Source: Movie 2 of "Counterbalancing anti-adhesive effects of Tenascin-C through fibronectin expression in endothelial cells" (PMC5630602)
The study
The authors culture vascular endothelial cells on different matrix protein coatings and ask how tenascin-C (TNC), a matrix protein found around tumour blood vessels, influences their behaviour and their own fibronectin matrix.

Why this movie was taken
It is one of three matching time-lapse films of sparsely plated human umbilical vein endothelial cells (HUVECs), started at cell seeding. In this one the dish was coated with TNC; the companion films use a non-coated dish and a dish coated with plasma fibronectin. Cells were in complete medium with 2% serum. Imaging is phase contrast with a 10x objective, single panel, greyscale; there is no fluorescent marker in the frames. Images were taken every 5 min. The supplement says 24 h, but the file has 210 frames, which at that interval is about 17.5 h, so the exact period covered is unsure. No clock or scale bar is visible in the frames supplied.

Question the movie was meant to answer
How do HUVECs attach, change shape, move and interact with one another over the hours after being plated on TNC?

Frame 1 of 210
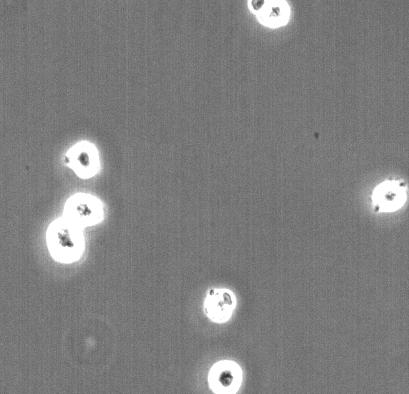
These are human endothelial cells, normally a flat sheet lining a vein, now sparsely seeded as single cells that must rebuild their hold on a surface. An endothelial cell usually does this by binding matrix with integrins, which cluster, link to actin and signal through focal adhesion kinase and Rac, so that actin polymerisation pushes out lamellipodia and myosin pulls against the new adhesions. It later secretes its own fibronectin and joins neighbours through VE-cadherin. Tenascin-C is a weaker, more ambiguous substrate: endothelial integrins such as αvβ3 can bind it, yet in other cell types it limits spreading, partly by interfering with fibronectin–syndecan-4 signalling. The film asks how far cells get on it, although the 2% serum probably also supplies some fibronectin and vitronectin.

At this moment the cells are still in the rounded state left by detachment. The eight or so in view are tall and nearly spherical, so they refract strongly into broad phase halos, and none shows a flat lamella. Small knobs at the margins of a few cells could be blebs or first protrusions. Two pairs touch, which may only reflect settling together or incomplete dissociation; junctions cannot be inferred. Whether any cell is firmly attached cannot be told from one frame.

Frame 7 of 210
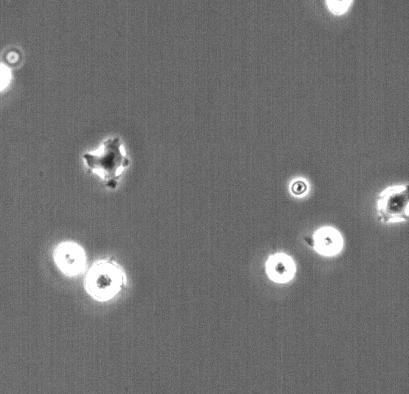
The population is splitting into cells that have caught the surface and cells that have not. Over about 30 min, several rounded cells travel more than a cell diameter between frames, without any leading edge, so they are probably still loose and carried by medium movement rather than crawling. The uppermost cell on the left and the one at the right edge hold their places and begin to flatten, losing much of their halo.

The left cell first extends a few knobs, then becomes a four-pointed body with concave margins. Integrin clusters probably anchor the points while actomyosin tension pulls the edge inward between them. Such patchy spreading would suit sparse or weak adhesion on TNC, but this film alone cannot show that.

A large cell below it stays put after an initial shift, extending and retracting small processes while still tall, probably a weakly held intermediate state. Contacts remain brief: the starting pair on the left separates, and a drifting cell touches the spreading one and leaves, so those were not stable junctions.

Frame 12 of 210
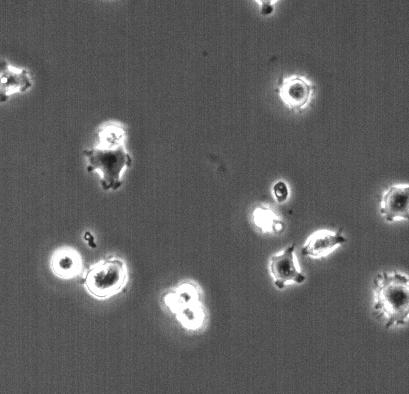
More cells now convert from loose spheres to anchored, spreading cells, each on its own schedule. Once anchored, shape changes fast: the lower cell of the central-right pair goes from round to angular within about 5–10 min, while its neighbour stays round longer, then puts out two opposed points. At the right margin a newly arrived cell flattens with many short projections all round. Another, near the top, stops drifting before it begins to flatten, consistent with integrin capture preceding actin-driven spreading.

The first four-pointed cell barely enlarges over these 25 min; its points split and reshape while its margins stay concave. Its adhesions are probably turning over under actomyosin tension, without broad lamellipodia. Weak support from TNC could explain this, but so could simply being early.

A clump floats past one spread cell without being captured. A drifting cell now rests against the four-pointed cell, so far only a contact. The large lower-left cell remains tall despite keeping its place, so holding on does not guarantee spreading.

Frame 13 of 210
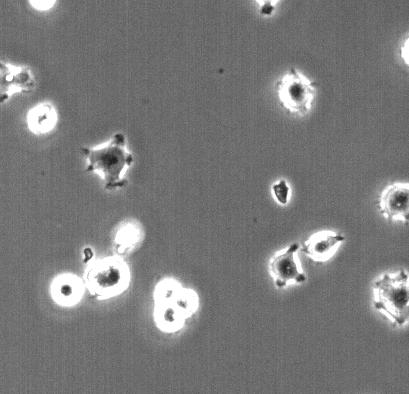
The anchored cells rework their adhesions while the loose ones keep moving. The drifting cell resting on the four-pointed cell has left within 5 min, so this contact also failed to hold. The margin it covered now carries a blunt new point, either just extended or previously hidden, and the two lower tips have joined into a short bar. The cell body has hardly grown, which fits local actin protrusion and adhesion turnover balanced by actomyosin tension rather than net spreading.

Conversion between shapes seems to run both ways. The lower right-margin cell goes from many short projections to fewer anchor points with straighter edges between them, probably as some adhesions mature and bear tension; the cell above it loses its straight edges and regains short projections. The upper-right cell is flattening, with a thinner halo and a ragged edge.

The floating clump rearranges but stays together, and the large lower-left cell is still tall; its broader halo may partly reflect the brighter exposure.

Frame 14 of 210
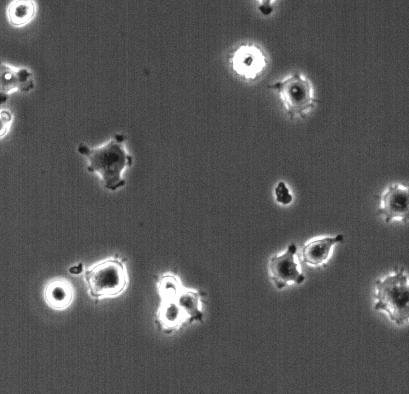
Attachment now reaches cells that had lagged. The floating three-cell clump has held its place and its right-hand member has flattened, with short projections along its outer margin, while the other two remain tall. Cells held together can thus engage the surface individually, probably through integrins on their free edges; whether they share VE-cadherin junctions cannot be seen.

The large lower-left cell, long held but tall, turns squarish and puts out fine processes from its upper margin. That supports the weakly held intermediate suggested earlier: its adhesions are probably now strong enough to transmit actomyosin tension. The image is darker, so thinner halos alone are weak evidence of flattening.

The many-pointed cell on the left consolidates its upper-left point into one larger knob without clearly enlarging, consistent with continued adhesion remodelling. The upper-right cell extends one longer process, while the right member of the central-right pair becomes teardrop-shaped, keeping its outer tip and rounding toward its neighbour. These are early asymmetries, not yet migration.

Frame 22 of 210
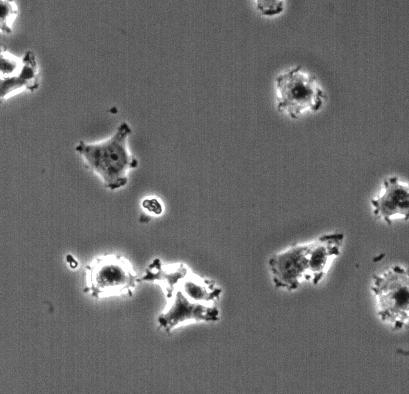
Adhesion has now sorted the population: over about 40 min some of the last drifting spheres leave view, others land and attach, and every whole cell remaining is anchored. One sphere settles against the cell already spread at the left edge and is flattening beside it within 5 min, so an anchored neighbour, or matrix it has laid down, may help capture. None clearly migrates. The cells still spread through many small points rather than broad lamellipodia. The upper-right cell loses its long process within 5 min and becomes a radial disc with short projections, so that early asymmetry did not become polarity. The four-pointed cell lengthens its upper corner but grows little, which makes "simply early" a weaker explanation and limited support from TNC more plausible.

Contacts now begin to last. The central-right pair has stayed together for about 35 min, and its bright gap has given way to a nearly continuous outline, which could be early VE-cadherin adhesion or simple overlap. All three clump cells have flattened without dispersing, and the upper one reaches the large lower-left cell through a thin process. That large cell keeps switching between angular and round, fringed outlines while remaining tall, probably because its adhesions bear tension only intermittently.

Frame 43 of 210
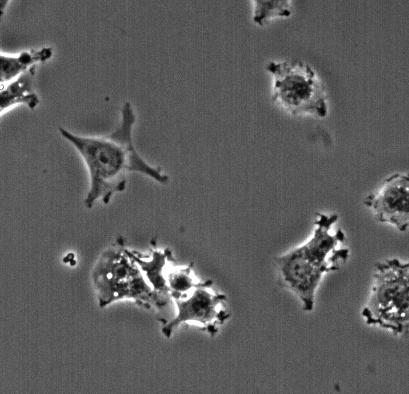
Spreading now advances by thinning and reaching, still without clear migration. Over about 105 min the four-pointed cell draws its corners into long arms around an almost stationary nucleus, with thin membrane webbing between some of them. Actin protrusion is probably advancing the tips while actomyosin tension keeps the sides concave. Its earlier small size was therefore partly delay, though a star shape still fits patchy adhesion.

The large lower-left cell finally flattens and shows granular cytoplasm. Its thin link to the clump broke within 15 min, so that contact did not last; a new bridge forms as it flattens, then widens into a broad interface. By the end its free side, away from the clump, carries a smooth, thin lamella, perhaps Rac-driven protrusion biased away from the contact. VE-cadherin may hold the interface, but overlap is possible.

Spreading remains reversible: one clump cell partly rounds up between neighbours. The upper-right disc only late gains two opposed points, while the central-right pair stays joined.

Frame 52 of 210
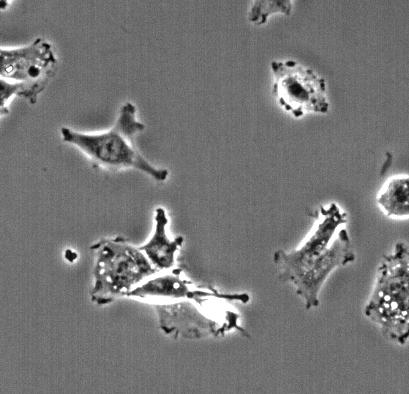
The cells now remodel faster than they gain ground: protrusion and retraction are both vigorous, but no cell clearly migrates. The star-shaped cell stretches its lower arm into a long, thin strand over about 30 min, then loses it within the next 10 min, and its body shifts slightly toward the remaining three. That slow stretch and quick collapse suggest that the tip adhesion gave way under actomyosin tension, which fits limited grip on TNC but does not prove it.

The rounded clump cell re-spreads within about 15 min. The clump stays together but pushes outward: one cell sends up a long arm, another grows a process away from its neighbours, and a broad thin lamella appears beside the lowest cell while its body becomes tall and bright. Contacts may bias protrusion toward free edges.

The upper right-margin cell draws in its projections and rounds up within 10 min, and at the end it is still rounded with a broad halo. So complete and sustained a rounding of a well-spread cell fits mitotic entry at least as well as adhesion failure, but no chromosome plate is visible yet. The upper-right cell also begins to contract centrally, which could be the same process, while a cleft opens within the central-right pair.

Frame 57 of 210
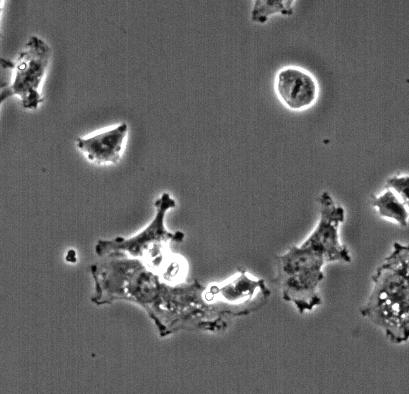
Some cells now round up to divide rather than because they lose grip. The upper right-margin cell, rounded at the last frame, shows a dark central bar resembling a metaphase plate for about 10–15 min, then cleaves within about 5 min and flattens as two angular daughters. The upper-right cell rounds within about 10 min and by the end shows a similar bar. In mitosis, cells typically dismantle most focal adhesions (PMC9106588) and stiffen the cortex, giving the spindle room. A clump cell also rounds between its neighbours and ends as two bright bodies, probably cytokinesis. TNC therefore does not block division here, although these cells may have been committed before plating.

The star-shaped cell pulls in its arms, losing the lower-right one within 5 min, and shrinks to a compact wedge. With others rounding for division around it, this could be the start of mitotic rounding; with no plate visible, adhesion failure under tension is not excluded.

Beside the dividing clump cell, the broad lamella is now continuous with the large granular cell. Its granules stream into it, and its nucleus begins to follow: this cell starts to crawl past its dividing neighbour. The central-right pair closes its cleft.

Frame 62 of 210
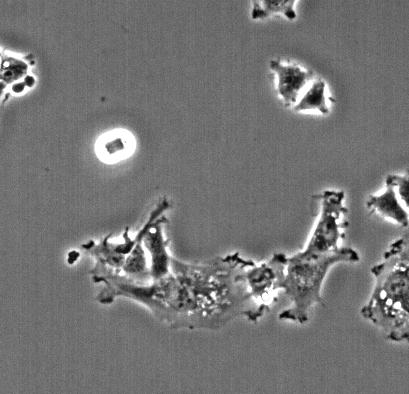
Division is now the dominant event, and it needs little time off the substrate. The upper-right cell holds its metaphase plate for about 10 min, cleaves within the next 5, and its daughters are angular and anchored 5 min later. The two bright bodies in the clump flatten into adjacent daughters, confirming cytokinesis, then lengthen together toward the free edge. Fast re-spreading suggests that integrin adhesions reform readily on TNC, perhaps at sites kept during rounding.

The former star-shaped cell rounds fully within 10 min, shows a central dark band, then elongates around a rectangular dark centre, probably entering anaphase. Its arm withdrawal was therefore most likely mitotic rounding rather than loss of grip.

Alongside the new daughters, the large granular cell makes the first clear translocation: its nucleus and granules advance about one and a half nuclear lengths into its broad lamella in 25 min, leaving a narrowing rear. TNC thus supports crawling as well as division, probably by Rac-driven protrusion with myosin drawing the body forward.

The tall cell at the clump's right end flattens and touches the central-right pair within about 10 min. The contact persists to the end, linking both groups into a chain; VE-cadherin may stabilise it, but overlap remains possible.

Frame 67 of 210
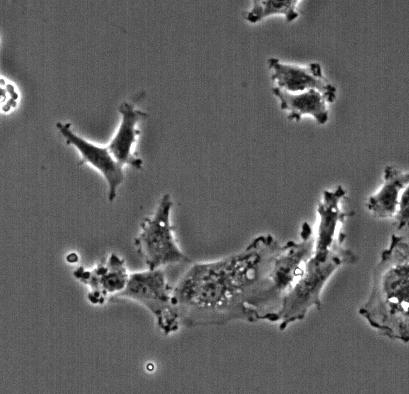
Division now gives way to re-spreading and rearrangement. The former star-shaped cell cleaves within 5 min of the last frame, confirming that its rounding was mitotic, and 5 min later its daughters are flattened and angular. They then pull apart into opposed arms while still touching near the division site. One sends a new tail toward the clump by the end. Integrin adhesions probably reform quickly, perhaps along retraction fibres left by the mother.

The clump daughters also diverge: one withdraws the process lying along its sister, turns squarish, then pushes a knobbed foot toward the opposite free edge. The large granular cell keeps crawling: its nucleus advances nearly another nuclear length in 25 min while its lamella extends ahead and its trailing arm, still anchored at first, is lost over the last 10 min. A front that holds while the rear lets go is the usual cycle of mesenchymal migration. The clump's end cell meanwhile contracts.

The upper-right daughters stay paired but swivel around each other. The left-margin cell ends rounded and heavily blebbed; strong cortical contraction on weak adhesion could explain this, and early apoptosis cannot be excluded from this view.

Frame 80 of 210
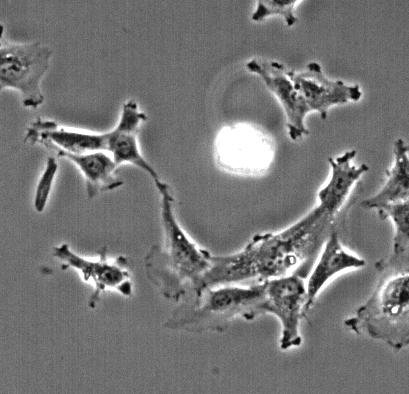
Contact now organises the cells, and more of them translocate. Over about 65 min the squarish clump daughter elongates and slides about three nuclear lengths along the margin of the granular cell. That cell's nucleus advances about two nuclear lengths in the first 25 min as its rear shortens; the cell then stretches back toward its neighbour. Integrin grip on TNC is therefore sufficient for sustained movement, probably by protrusion coupled to actomyosin contraction, with neighbours serving as tracks.

The blebbed left-margin cell moves in while round, meets a daughter of the star-shaped cell within 20 min, and soon flattens into a spindle alongside it, so its blebbing was not apoptosis but a reversible, weakly adherent state. The daughters' group reaches the clump through a thin bridge, building a cord-like chain. VE-cadherin may stabilise these links, but other contacts fail: the clump's left-end cell thins its link and detaches.

The upper-right daughters spread outward while staying joined. The large bright sphere arrives out of focus, so it is floating, not a dividing cell.

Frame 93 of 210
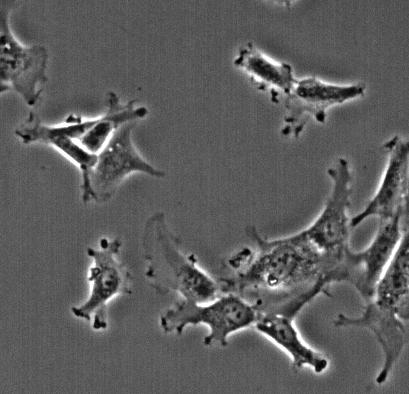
Cells now change partners by crawling along one another. The cell bridging the clump and the star-cell daughters' group barely moves for the first 20 min. Over the next 45 min its body slides several nuclear lengths toward the daughters, its clump end drawn into a thin tail. The tail lets go within the last 10 min, and the cell flattens against its new neighbours. Its front adhesions, perhaps reinforced by VE-cadherin, probably outheld its rear integrins as actomyosin pulled. The cord I described earlier was therefore a transient link.

As the tail leaves, a clump cell sends a broad thin lamella into the vacated space within 10 min, consistent with Rac-driven protrusion freed from contact, or guided by matrix left on the path. At its opposite end the clump gains a broad contact with the right-margin cells, outgrowing earlier thin processes.

The detached cell below the daughters' group protrudes in several directions but travels little, so neighbours probably help persistent movement on TNC. The upper-right daughters narrow and realign end to end, still joined.

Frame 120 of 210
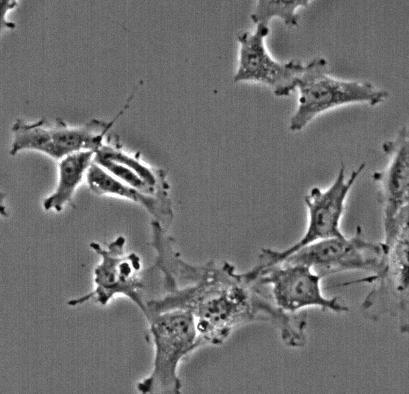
Cells keep passing between groups by crawling, so the clump loses another member. The broad lamella that filled the vacated space proves to be the front of a second migrant: over about 45 min its cell narrows into a spindle and swings toward the star-cell daughters' group, and by about 70 min it bridges the gap. Its body then advances while the clump end thins to a tail, which is gone 20–40 min later. Again the front probably outholds rear integrins under actomyosin pull. The clump sends another thin lamella into the gap within about 20 min, nearly meeting one from the group, which favours contact release or a matrix trail as the cue.

The group first bunches, then fans out and ends with three cells elongated side by side. One arm withdraws, leaving a retraction fibre still held at its tip. The left-edge cell touches this group, then leaves.

The detached cell still travels little until the clump contacts it. The upper-right daughters flatten, stay joined and touch a neighbour above; VE-cadherin could stabilise this, but is unseen.

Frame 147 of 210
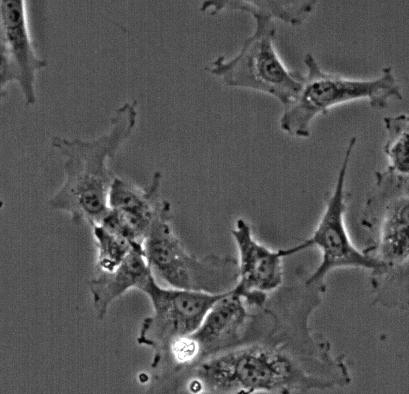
The scattered groups now merge into one branching chain, with more traffic toward contacts than away. Within 25 min the star-cell daughters' group sends a knob-tipped strand to the clump, and a thin bridge is still there at about 65 min. By 90 min the bridge is thicker, as a clump cell moves up to meet it. A group cell then slides alongside behind a broad lamella, and by the end a long cell–cell border replaces the strand. Protrusion probably supplies the advance and actomyosin tension helps draw the cells together. VE-cadherin may hold the border, but overlap is possible.

The detached cell loses its clump contact within 25 min and barely travels; the group reaches and incorporates it, again suggesting that persistent movement on TNC depends partly on neighbours. The granular cell spreads into a very broad sheet, so TNC, perhaps with serum or cell-made fibronectin, permits extensive spreading. The star shapes seen earlier were therefore not a fixed limit.

About an hour in, a refractile sphere enters from outside the field and lodges between clump cells. It never flattens, unlike the spheres that attached early, so it is probably a dead or dying cell caught on its neighbours. The central-right cells regroup but remain linked by a thin process, while the upper-right daughters stay joined.

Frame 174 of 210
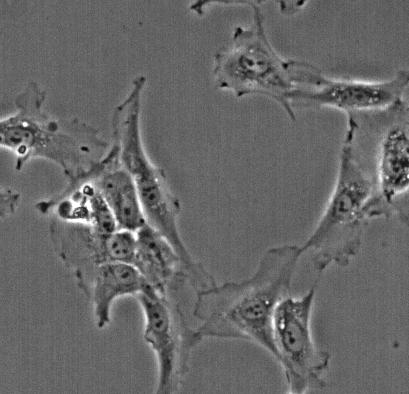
The endothelial cells now sort into a denser island tied to its neighbours by extended cells. The star-cell daughters' group draws in clump members and ends with several nuclei packed between short, shared borders, while its edge cells stay elongated. Matching spreading and contraction at stable contacts could produce this; VE-cadherin probably helps, but overlap is not excluded.

The merger is selective. The granular cell loses its broad border with the clump, is linked by a thin strand within about 70–90 min, then largely leaves view. Meanwhile a cell bridging the island and the central-right cells holds nearly still for about an hour, then moves toward the latter mainly within 20–25 min, as if its rear adhesions had yielded. It ends with a broad lamella facing back to the island.

The upper-right sisters, joined since their division, now change partners. One is touched by a right-edge cell within 25 min and keeps that contact; the other crawls away out of view, and the link between them thins to a strand that parts at about 100 min. Even a long-held contact is thus not permanent. A right-hand cell reaches this new pair, and a left-edge cell spreads into contact with the island, extending the arc around open TNC. The refractile sphere is carried onto the island and breaks into smaller bodies, consistent with a dying cell fragmenting.

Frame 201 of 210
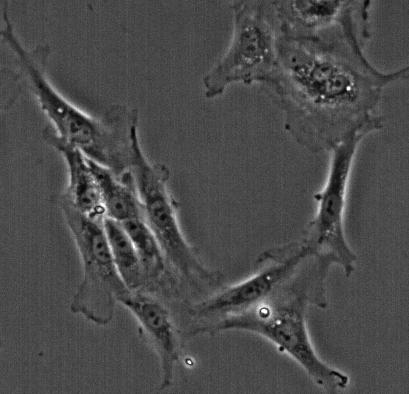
The island now trades compact packing for alignment, as its cells lengthen into parallel spindles along shared borders over about 135 min. Shared actomyosin tension across these contacts, with VE-cadherin probably transmitting it, would produce this; neighbours guiding one another's elongation is another possibility. The left-edge cell joins the line: its nucleus moves toward the island while the opposite end is drawn into a long tail still holding the substrate.

The refractile fragments persist for most of the interval, then all but a small ring leave the margin within the last 20 min, which favours shedding over engulfment. The cell beneath contracts and brightens, but flattens by the end, so it was not dying.

The granular right-edge cell moves more than a nuclear length to join the upper pair and spreads broadly. The spindle cell below shuttles down then back while keeping both contacts. The arc thus stays connected around bare TNC, showing that cells stretch along neighbours rather than fill the gap.

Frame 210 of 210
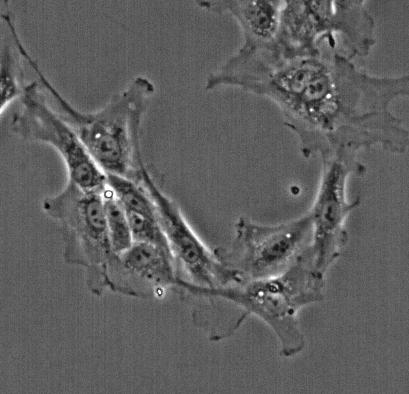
The chain draws together without breaking, as cells give up outer holds and keep their contacts. The lowest island cell loses its downward tail within 10 min, flattens crosswise, then moves up against the packed cells. The cell on the island's inner margin slides more than a nuclear length along it toward the bridge. The lower bridging cell thins its outer tail, shortens it late, and shifts toward the island while its inner arm becomes a taut-looking strand. Contacts probably outhold rear integrin adhesions under actomyosin tension, perhaps with VE-cadherin.

Protrusion continues: the upper bridge cell spreads a ruffled lamella over bare TNC within 10 min, but the gap stays open. At the opposite end, an island cell reaches toward a newly arriving cell.

By the end, these HUVECs have attached, spread, divided and migrated on TNC, yet remain a constantly rearranging chain rather than a sheet. Sparse seeding could explain that; TNC's contribution needs the companion films.

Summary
Endothelial cells rebuild tissue by coupling their grip on matrix to their grip on each other. Integrins probably anchor actin-driven protrusions, and myosin then pulls against those anchors and against neighbours. No molecules are labelled, so these assignments are inferred.

Assuming 5 min per frame, the cells began round, and many were loose. Some anchored by 30 min, and every whole cell in view was anchored by about 1.8 h. Spreading was uneven and reversible, through small points and star shapes, with broad lamellae from about 3.5 h. Between about 4.1 and 5.2 h, at least four cells rounded and divided, and their daughters flattened within minutes.

Clear translocation began during the same period: from about 4.4 to 5.9 h the large granular cell moved its nucleus roughly five nuclear lengths, and others followed, mostly along neighbours. From 7 to 10 h cells changed groups by holding at the front and releasing their tails. By 12–14 h the groups had merged into an island and a branching chain, while one long-joined pair of sisters parted. The island's cells aligned by 16.7 h, and at 17.4 h the chain still curved around bare TNC.

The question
On TNC, HUVECs attach within the first two hours, spread in patches with frequent retraction, then divide, elongate and crawl mainly along or toward neighbours. Contacts are at first brief, then last longer, but cells still exchange partners, forming a chain rather than a sheet.

The movie answers the descriptive question clearly: frames 7–22 show attachment, 22–52 spreading, 50–67 division, 54–120 movement and 120–210 group assembly. The companion films help with what TNC does. On the uncoated dish and on plasma fibronectin most cells are already flattened in the first frame and carry broad, smooth lamellae within 30 min, a state reached on TNC only after hours. This fits delayed, weak spreading on TNC, provided the films start equally soon after seeding, which cannot be checked. The chain is less specific: the sparse uncoated cells also form chains around open gaps, while the fibronectin field is denser and ends nearly confluent. Sparse seeding could therefore explain the missing sheet. The films cannot show the roles of serum proteins or cell-made fibronectin, nor whether contacts contain VE-cadherin.

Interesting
First, divisions cluster: at least four of about a dozen anchored cells complete cleavage within about 35 min (frames 56–63). The divisions are certain, but synchrony is tentative with so few cells. Cells already in late S or G2 may have waited for adhesion before entering mitosis. Labelling with EdU before plating, FUCCI imaging and varying attachment time would test this.

Second, migrants follow one another into the same gap (frames 80–120), while an isolated cell protrudes but barely travels. The two migrants appear to be sisters from the clump division at frame 57, so shared state is one explanation. Deposited fibronectin could also mark a path, or release from contact could free Rac. The sequence is clear, its cause is not. Live-labelled fibronectin, fibronectin knockdown and a Rac biosensor would separate these.

Third, the granular cell that joins the upper group shows two nuclei side by side within one granular zone from about frame 194 to 210, moving together. That favours a binucleate cell, through failed cytokinesis or fusion, over two overlapping cells, but without nuclear and membrane labels I am unsure.

